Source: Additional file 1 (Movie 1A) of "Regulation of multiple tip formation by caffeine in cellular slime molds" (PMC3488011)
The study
The authors work with slugs, the motile multicellular stage of cellular slime molds, which normally have a single tip acting as an organiser. They transfer slugs to agar with or without caffeine, a drug already known to induce extra tips in Dictyostelium discoideum, and examine cAMP signalling, cell movement and cell types.

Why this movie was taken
It is the untreated control for a cell-tracking experiment; a companion movie shows a slug on 5 mM caffeine. Wild-type D. discoideum AX2 cells were stained with the green fluorescent dye CFSE and mixed 1:49 with unlabelled AX2 cells, so only a small fraction of cells is bright. The dye marks individual cells, not a cell type. The mixed slug was put on plain non-nutrient buffered agar without caffeine and imaged by fluorescence microscopy. It is a single panel; no clock, scale bar or label marks the front or back of the slug, and the frame interval is not stated. The file has 9 frames, about 5 of them distinct.

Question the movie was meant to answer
How, if at all, do individual labelled cells change position within an untreated slug?

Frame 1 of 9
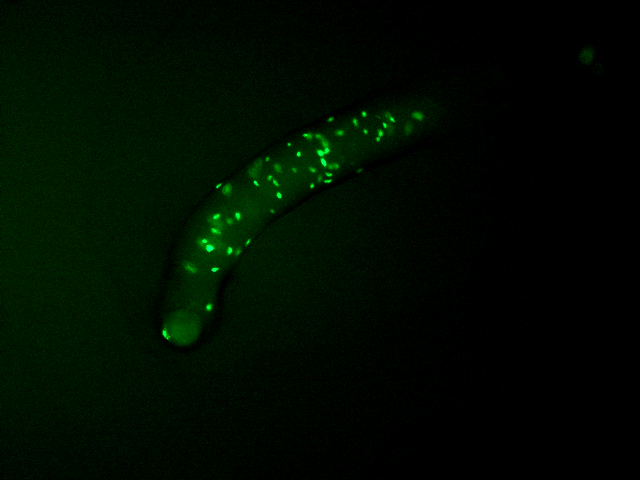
This is a Dictyostelium slug, a migrating body of many thousands of amoebae inside a sheath of cellulose and protein. From other work, a single tip leads it: prestalk cells fill roughly the front fifth, while prespore cells and scattered anterior-like cells fill the rest. The tip organises the slug: cAMP waves start there and pass backward through the prespore zone as cells relay the signal [PMC6478855]. Cells crawl forward by chemotaxis and can rotate, most often near the tip. Caffeine interferes with cAMP relay, so this untreated slug shows the baseline: do cells advance together, or change places with their neighbours?

Here the slug is one intact, unbranched, curved cylinder with no sign of extra tips. CFSE-bearing cells are scattered along the body, with a loose band roughly two-thirds of the way back from the rounded end, and few near that end. CFSE marks individuals whatever their fate, so this unevenness need not reflect cell type; it could come from imperfect mixing or sorting. Sharp spots are probably single cells or small groups, and blurred ones lie out of focus. The rounded end, with its diffuse glow, may be a raised tip, and a faint patch beyond the opposite end could be cells shed in the trail, but only movement can settle which end leads.

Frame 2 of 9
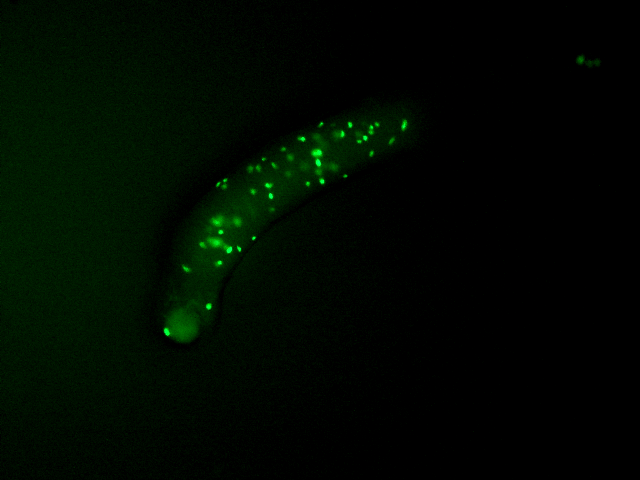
The slug's tapered end advances toward the rounded end, which hardly moves, so the body shortens in projection by about 6%. CFSE-bearing cells nearest the tapered end shift most, those of the band ahead of them about a third as far, and those beside the rounded end stay almost fixed. This supports the rounded end as the front. The rear cells are probably crawling up behind a tip that has paused or is lifting off the agar, where its advance would be hidden in this top view. The patch behind the slug resolves into three spots, as expected of a few cells shed in the trail. The brightest lies slightly nearer the slug than the patch did, but the tail withdraws about twice as far, so the gap behind the slug widens.

Along the rear and middle, the labelled cells largely keep their order, so they appear to travel with their neighbours. In the anterior third the pattern changes more: some spots blur, others sharpen, and a few seem displaced toward the inner flank. This could be local rotation or movement in depth, but tilting or refocusing would look similar, and individual matches there are uncertain.

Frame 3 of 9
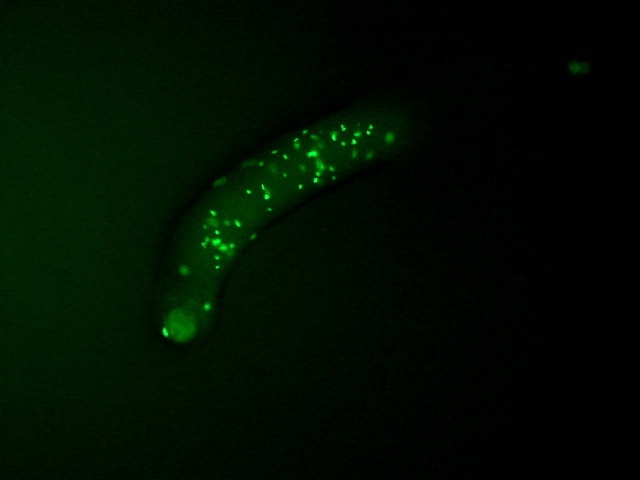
The slug's rear keeps drawing up behind a nearly stationary front, so the body shortens further in projection. CFSE-bearing cells at the tail shift most, the band ahead of them much less, and the two cells beside the tip hardly move. Either the rear cells are crawling into a more compact body, or the front is rising out of view; this top view cannot separate the two.

In the middle and anterior third, recognisable groups keep their order as they move, so cells mostly travel with their neighbours. The extra sharp spots in the anterior cluster need not be arrivals: central cells have sharpened while flank and rear cells have blurred, as expected if focus moved relative to the body's curved surface. That weakens my earlier suggestion of rotation there.

Behind the tail, the trail spots have shifted toward the slug again and now appear as two overlapping blurs, so they are not fixed to the agar. They do not gain on the tail, which advances farther. They may be cells caught in trailing sheath that is being dragged, or shed amoebae crawling after the slug, though drift is possible.

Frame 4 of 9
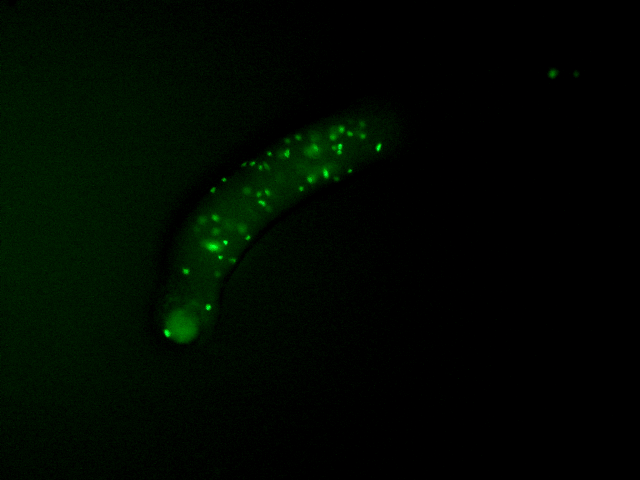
The slug still draws its tail forward behind a nearly fixed front, at close to its earlier pace: the gap between the rearmost labelled cell and the tip closes by about another 5%. The cells beside the tip keep their places, while recognisable groups in the middle and anterior third make small shifts without clearly passing one another. At the tail, though, the rearmost cell moves farther than the outer-flank cells just ahead of it and edges toward the inner flank, so neighbours there may be changing relative places as the rear bunches up, or the tail may be bending.

The labelled pattern looks more reshuffled than it probably is. Cells on both flanks have sharpened, with elongated blurs on the outer flank resolving into pairs, while the anterior cluster and central rear cells have softened. This reverses the previous change, as expected if focus now sits nearer the slug's mid-depth, so it is not good evidence for sorting or rotation. Individual matches in the crowded rear remain uncertain.

Behind the tail, the two trail spots have separated, the nearer having moved more than twice as far toward the slug. Uniform drift cannot explain that. They may be shed amoebae crawling after the slug, perhaps by chemotaxis, although stretched, dragged sheath could also separate them.

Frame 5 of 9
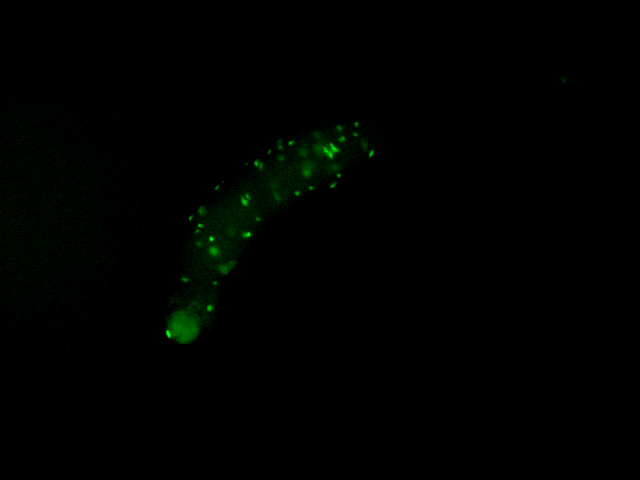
The slug closes the gap behind its tip: two labelled cells on opposite flanks of the neck advance by similar small amounts, while the two beside the tip stay almost fixed. The tail moves forward by about as much as the neck cells, less than in earlier steps. The simplest reading is that cells crawl up against a paused or rising front and shorten the gap behind it. The neck looks thinner, but this image is darker overall and its faint edges are lost, so it need not have narrowed.

The anterior cluster is rearranged more than before. Its bright central cells spread into a looser arc, and sharp cells now line the outer flank. The outer-flank pair farther back has barely moved, so these sharp cells are more likely blurred flank cells brought into view by tilting or a change of focus than cells that slid forward. In the middle, a tight pair may have advanced farther than the tail, which would mean local slippage between neighbours. These matches are too uncertain to claim sorting or rotation.

Behind the tail only one faint spot remains. It may be the farther amoeba moved closer, but the dimmer image and lost partner leave chasing cells unproven.

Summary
A Dictyostelium slug moves because thousands of amoebae crawl within a shared sheath. Other work shows that one tip organises them through cAMP waves that start there and pass backward [PMC6478855]. CFSE marks a few individuals regardless of fate.

The frame interval is unknown, so timing is by frame. In frame 1 the slug is a single curved cylinder, with labelled cells along most of its body and few beside the rounded end, the probable front. From frame 1 to 5 the rearmost labelled cell advances steadily while the two beside the tip stay almost fixed, so the distance between tail and tip shrinks by about a fifth. The band behind mid-body moves little. Recognisable groups mostly keep their order, although focus changes in frames 3 and 4 alter which cells are sharp. In frame 5 the gap behind the tip closes slightly and the anterior cluster looks rearranged.

Frames 6 to 9 are also distinct, though darker. The rounded end now moves back toward the body, carrying the cells beside it, and its glow strengthens relative to the body. By frame 9 the slug is roughly a third shorter in projection than at the start.

The slug is probably gathering its rear while its tip rises; no second tip appears.

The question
This movie answers the question partly. In frames 1 to 4 labelled cells change position mainly by advancing with their neighbours, and displacement falls from tail to tip; groups in the middle keep their order most clearly in frames 2 to 4. By frame 5 tail and neck cells advance by similar small amounts. At the tail, the rearmost cell advances farther than the outer-flank cells ahead of it, so neighbours can shift relative to one another. I saw no unambiguous exchange between front and rear, nor proven rotation. Several spots in the middle are drawn out across the body in frames 6 to 8, which could mean crosswise movement during the exposure, or simply adjacent or elongated cells. Sparse sampling, crowding and focus shifts make matches uncertain. Without a known frame interval, speeds cannot be given. In the companion movie the caffeine-treated slug's cells shift almost uniformly by very little per frame, but one slug each at unknown intervals cannot show what caffeine changes.

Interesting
First, the tail advances while the tip stays put until frame 5, and then the tip retreats toward the body. Both would be expected in a top view if the tip lifts at the start of culmination, which light favours in other work [PMC6478855]. A slug contracting flat on the agar could look the same. I am confident of the shortening but only moderately sure of its cause: the stronger glow could come from looking down an upright tip, but exposure may have changed. Side-view or confocal imaging would show whether the tip rises.

Second, the tip region shows only two distinct labelled cells through frame 5. Labelled cells may be under-represented among prestalk cells, through staining effects or uneven mixing, or deeper ones may be hidden in the diffuse glow. My confidence is low. Optical sections, a swapped-dye control and a prestalk reporter would test this.

Third, the spots behind the tail shift toward the slug from frame 1 and separate by frame 4, yet overall they do not gain on the tail. Slugs are known to leave prestalk cells in their slime trail [PMC4627915], so they may be shed amoebae following it, or cells in stretched, dragged sheath. I am moderately sure of the movement but not of chasing, because only one faint spot remains in frame 5. Faster imaging with fixed beads on the agar and a sheath stain would separate these.

